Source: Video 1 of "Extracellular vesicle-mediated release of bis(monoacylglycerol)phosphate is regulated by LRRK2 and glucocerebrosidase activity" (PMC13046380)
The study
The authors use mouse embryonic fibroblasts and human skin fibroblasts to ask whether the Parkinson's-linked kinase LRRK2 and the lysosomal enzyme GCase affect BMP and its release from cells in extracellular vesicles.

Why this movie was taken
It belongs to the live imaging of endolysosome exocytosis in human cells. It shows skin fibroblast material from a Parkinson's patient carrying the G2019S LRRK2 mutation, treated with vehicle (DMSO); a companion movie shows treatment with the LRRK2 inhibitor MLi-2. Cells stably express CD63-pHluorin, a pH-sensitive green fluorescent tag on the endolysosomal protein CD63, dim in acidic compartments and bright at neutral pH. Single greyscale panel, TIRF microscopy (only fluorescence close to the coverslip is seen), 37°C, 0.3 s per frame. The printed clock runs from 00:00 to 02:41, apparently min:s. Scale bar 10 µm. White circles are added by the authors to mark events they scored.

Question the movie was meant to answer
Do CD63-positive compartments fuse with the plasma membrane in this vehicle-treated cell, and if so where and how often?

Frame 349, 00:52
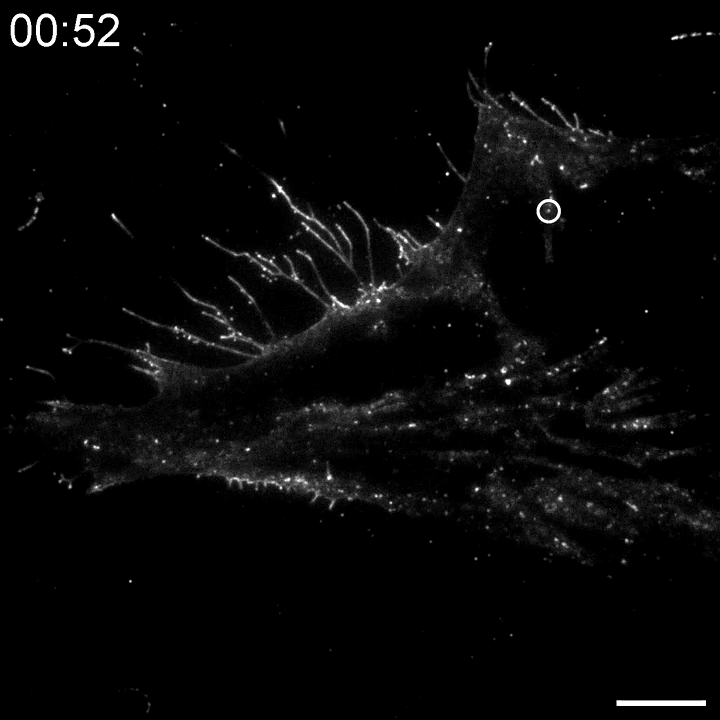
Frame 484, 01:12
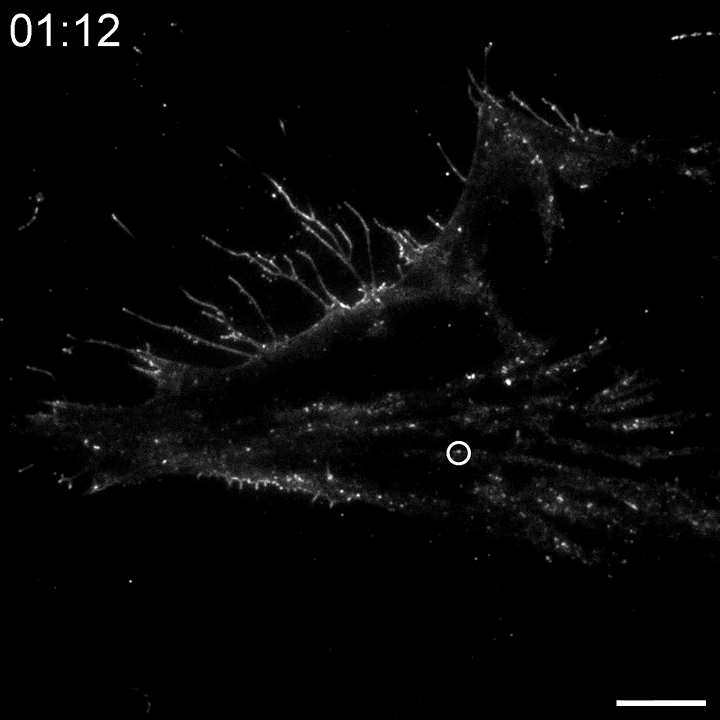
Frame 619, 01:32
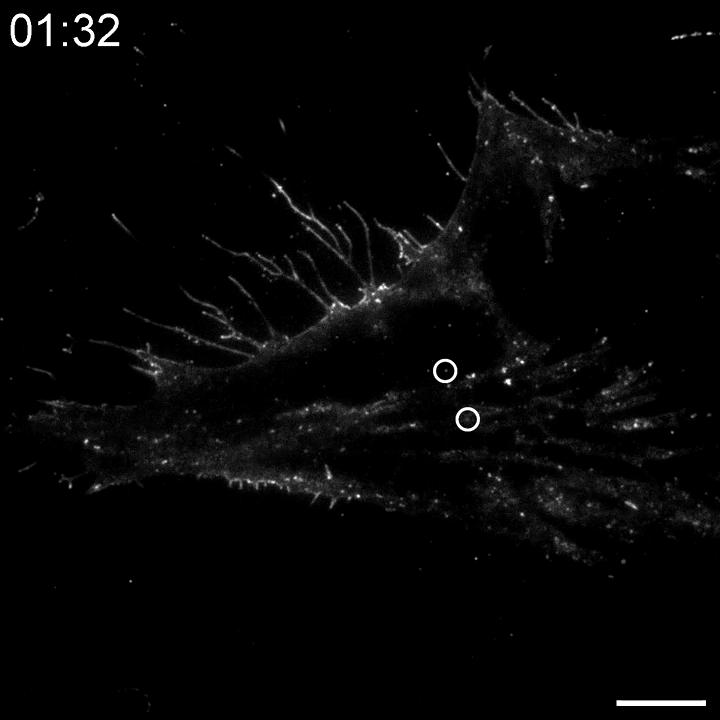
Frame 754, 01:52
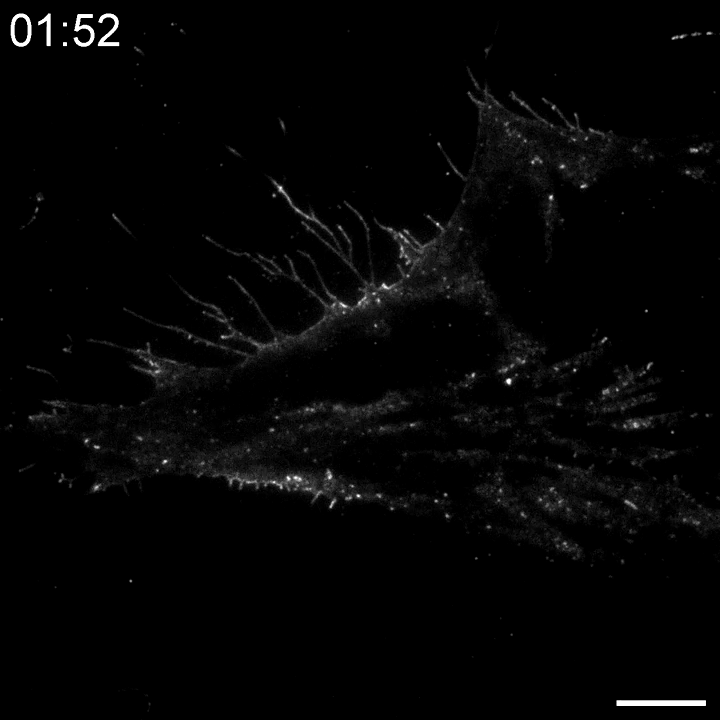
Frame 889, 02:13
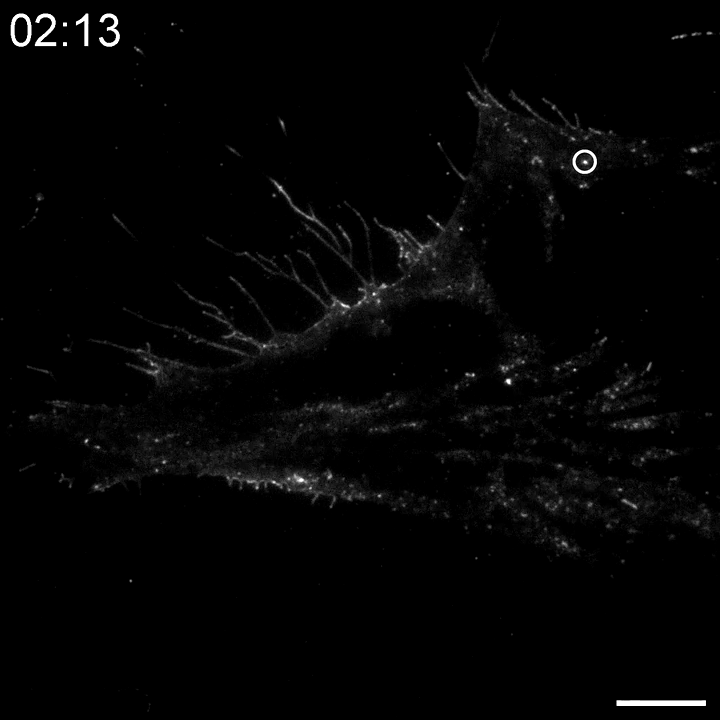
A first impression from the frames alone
Scored events concentrate in a small zone beside the dark central region, with two clear flashes under 1 µm apart. Seen: eight of the 21 marks (00:37, 01:12, 01:21, 01:25, 01:30, 01:32, 02:16, 02:36) fall within roughly 13 by 9 µm, judged from the circles. The 01:12 and 02:36 circles are centred less than about 1 µm apart, and both are sharp flashes halving in about 0.6 s in a dim stretch between ridges; the 01:32 and 02:16 circles coincide, although those two signals are weak. The notes call the events scattered and miss the 01:12/02:36 pairing. Inference: endolysosomes may be delivered to a preferred zone near the cell centre, for instance along microtubules, with reusable docking sites. Some of these marks sit on existing puncta, and TIRF reach may favour this zone, so chance and visibility remain possible.

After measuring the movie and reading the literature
Marked fusions cluster, but marking is incomplete
In one cell, 9 of the 21 flashes marked by the authors crowd into a small area and four pairs lie within 1 µm, but many similar unmarked flashes elsewhere show that the marking is incomplete, so a preferred release zone is not established.

The decisive tests cannot be run here: more vehicle-treated cells, unannotated footage, and microtubule or adhesion markers. This is one field, and the one test of my own visibility account came out partly against it.

Cells can release material anywhere on their surface or at favoured places. The first reader saw the authors' fusion marks crowd beside the dark central region and proposed a preferred zone with reusable docking sites. The marks are where the reader put them: 9 of 21 fall in a box covering 8% of the cell, counting one the reader left out. The flashes at 01:12 and 02:36 are sharp and 0.69 µm apart after drift correction, so they are neighbours and not one spot. The coincident pair at 01:32 and 02:16 sits on a fluctuating punctum. A better pair, 0.54 µm and 90 s apart, lies at the right-hand tip, outside the zone.

Against uniform placement the crowding is unlikely (p = 0.0015). But the marks are not a full census. Unmarked brightenings just as strong are common, and several look by eye like fusion bursts. The zone holds 4 of 64 unmarked candidates above 70 grey levels and 1 of 16 that pass a strict halo test, which is no excess. Planted spots are detected about equally well inside and outside it, so the detector was not blind there.

Why were these flashes marked? Marks sit on dimmer ground than unmarked candidates (5 versus 18 grey levels), and the zone is dim, which fits easier scoring. Yet matching candidates for background leaves the crowding unusual (p = 0.025), and 3 of the 10 strongest marks are in the box. Counting each close pair once weakens it again (p = 0.08). I put uneven marking at about 50%, a real zone at 20%, and chance with a zone chosen afterwards at 20%. Delivery along microtubules and docking sites are untested.

Four marked pairs within 1 µm exceed uniform chance but only marginally exceed the candidates (p = 0.04 and 0.09). Three bursts in one corner, only one of them marked, fall within about 1.4 µm. Recurrence in small neighbourhoods is possible but not shown.

The paper counts events and does not analyse their positions; Figure 7H uses this same cell and takes its example from the tip. Video 2 has six marks and cannot test the idea. Secretion hotspots beside adhesions are known for post-Golgi cargo, so even a real zone would be a further case of a known kind.

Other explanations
1. Real preferred zone in this cell (about 20%). For: the p = 0.025 background-matched scan and 3 of 10 strongest marks in the box. Against: no excess of unmarked strong candidates there; the brightest endolysosome cluster in the wide-field view is at the lower right by eye. Microtubule delivery and docking sites are wholly untested: no such marker. 
2. Small recurrent neighbourhoods of 0.5-1.4 µm anywhere (about 20% that some are real; compatible with the above). For: 4 marked pairs under 1 µm in 21 marks, p = 0.001-0.007 against uniform or intensity-weighted placement; 7.5/97.5 s at 0.54 µm; three bursts near (472,286) at 36, 80, 128 s, only the last marked. Against: p = 0.04 and 0.09 against candidates; one pair is a fluctuating punctum, one lies in faint specks. 
3. One persistent punctum moving in depth: likely for 01:32/02:16 and 01:21; unlikely for 01:12/02:36, which rise within a frame and lie 0.69 µm apart. 
4. Chance with a zone chosen afterwards (about 20%): collapsing each pair to one site leaves 6 in the fullest window, p = 0.08. 
5. Drift: at most 1 px, excluded.

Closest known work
Nearest: PMC6605799 (opened), exocytosis of post-Golgi cargo in HeLa cells restricted to hotspots beside focal adhesions, reached along microtubules with RAB6. Same: uneven, favoured zones by TIRF. Different: newly made cargo, not CD63 endolysosomes; adhesion marker present there. 
PMC11605659 (opened): CD63 compartments in beta cells release mainly away from the border. Same protein and non-peripheral preference; no repeat-site analysis in the passages read. 
PMC12077462 (searched inside): amphisome secretion at focal adhesion sites. 
PMC5839777 and PMC439782, searched inside: nothing on repeated sites found. PMC7190671, passages read: fusion precedes adhesion formation and deposits at the cell front. 
A remembered study on membrane tension and lysosomal exocytosis was not found, so only a lead. Left as new: at most a one-cell hint of recurrent CD63 flashes 0.5-1.4 µm apart in a fibroblast.

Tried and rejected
Detector run out of memory and no output; the streaming version loosely found 18 of 21 marks after its flash filter but thousands of other brightenings. The candidate list of a check kept only 12 of 21 marks. The strict halo filter rejected all 21 marks, because the drawn ring spoils its halo measure, so it is used for unmarked events only. A ring-aware version kept 67, of which 6 are marks and 4 in the zone; they cluster strongly (fullest window 19 v 10.8 by chance, 11 pairs under 1 µm v 3.3, p about 0.001), which would favour clustering in general, but away from the claimed zone; I do not take it as biology because the filter favours bright areas and includes moving puncta. A repeat site at (350,453) was dropped as a moving punctum. My first version said dimness could explain the crowding; the background-matched test only partly agrees and the claim was narrowed.

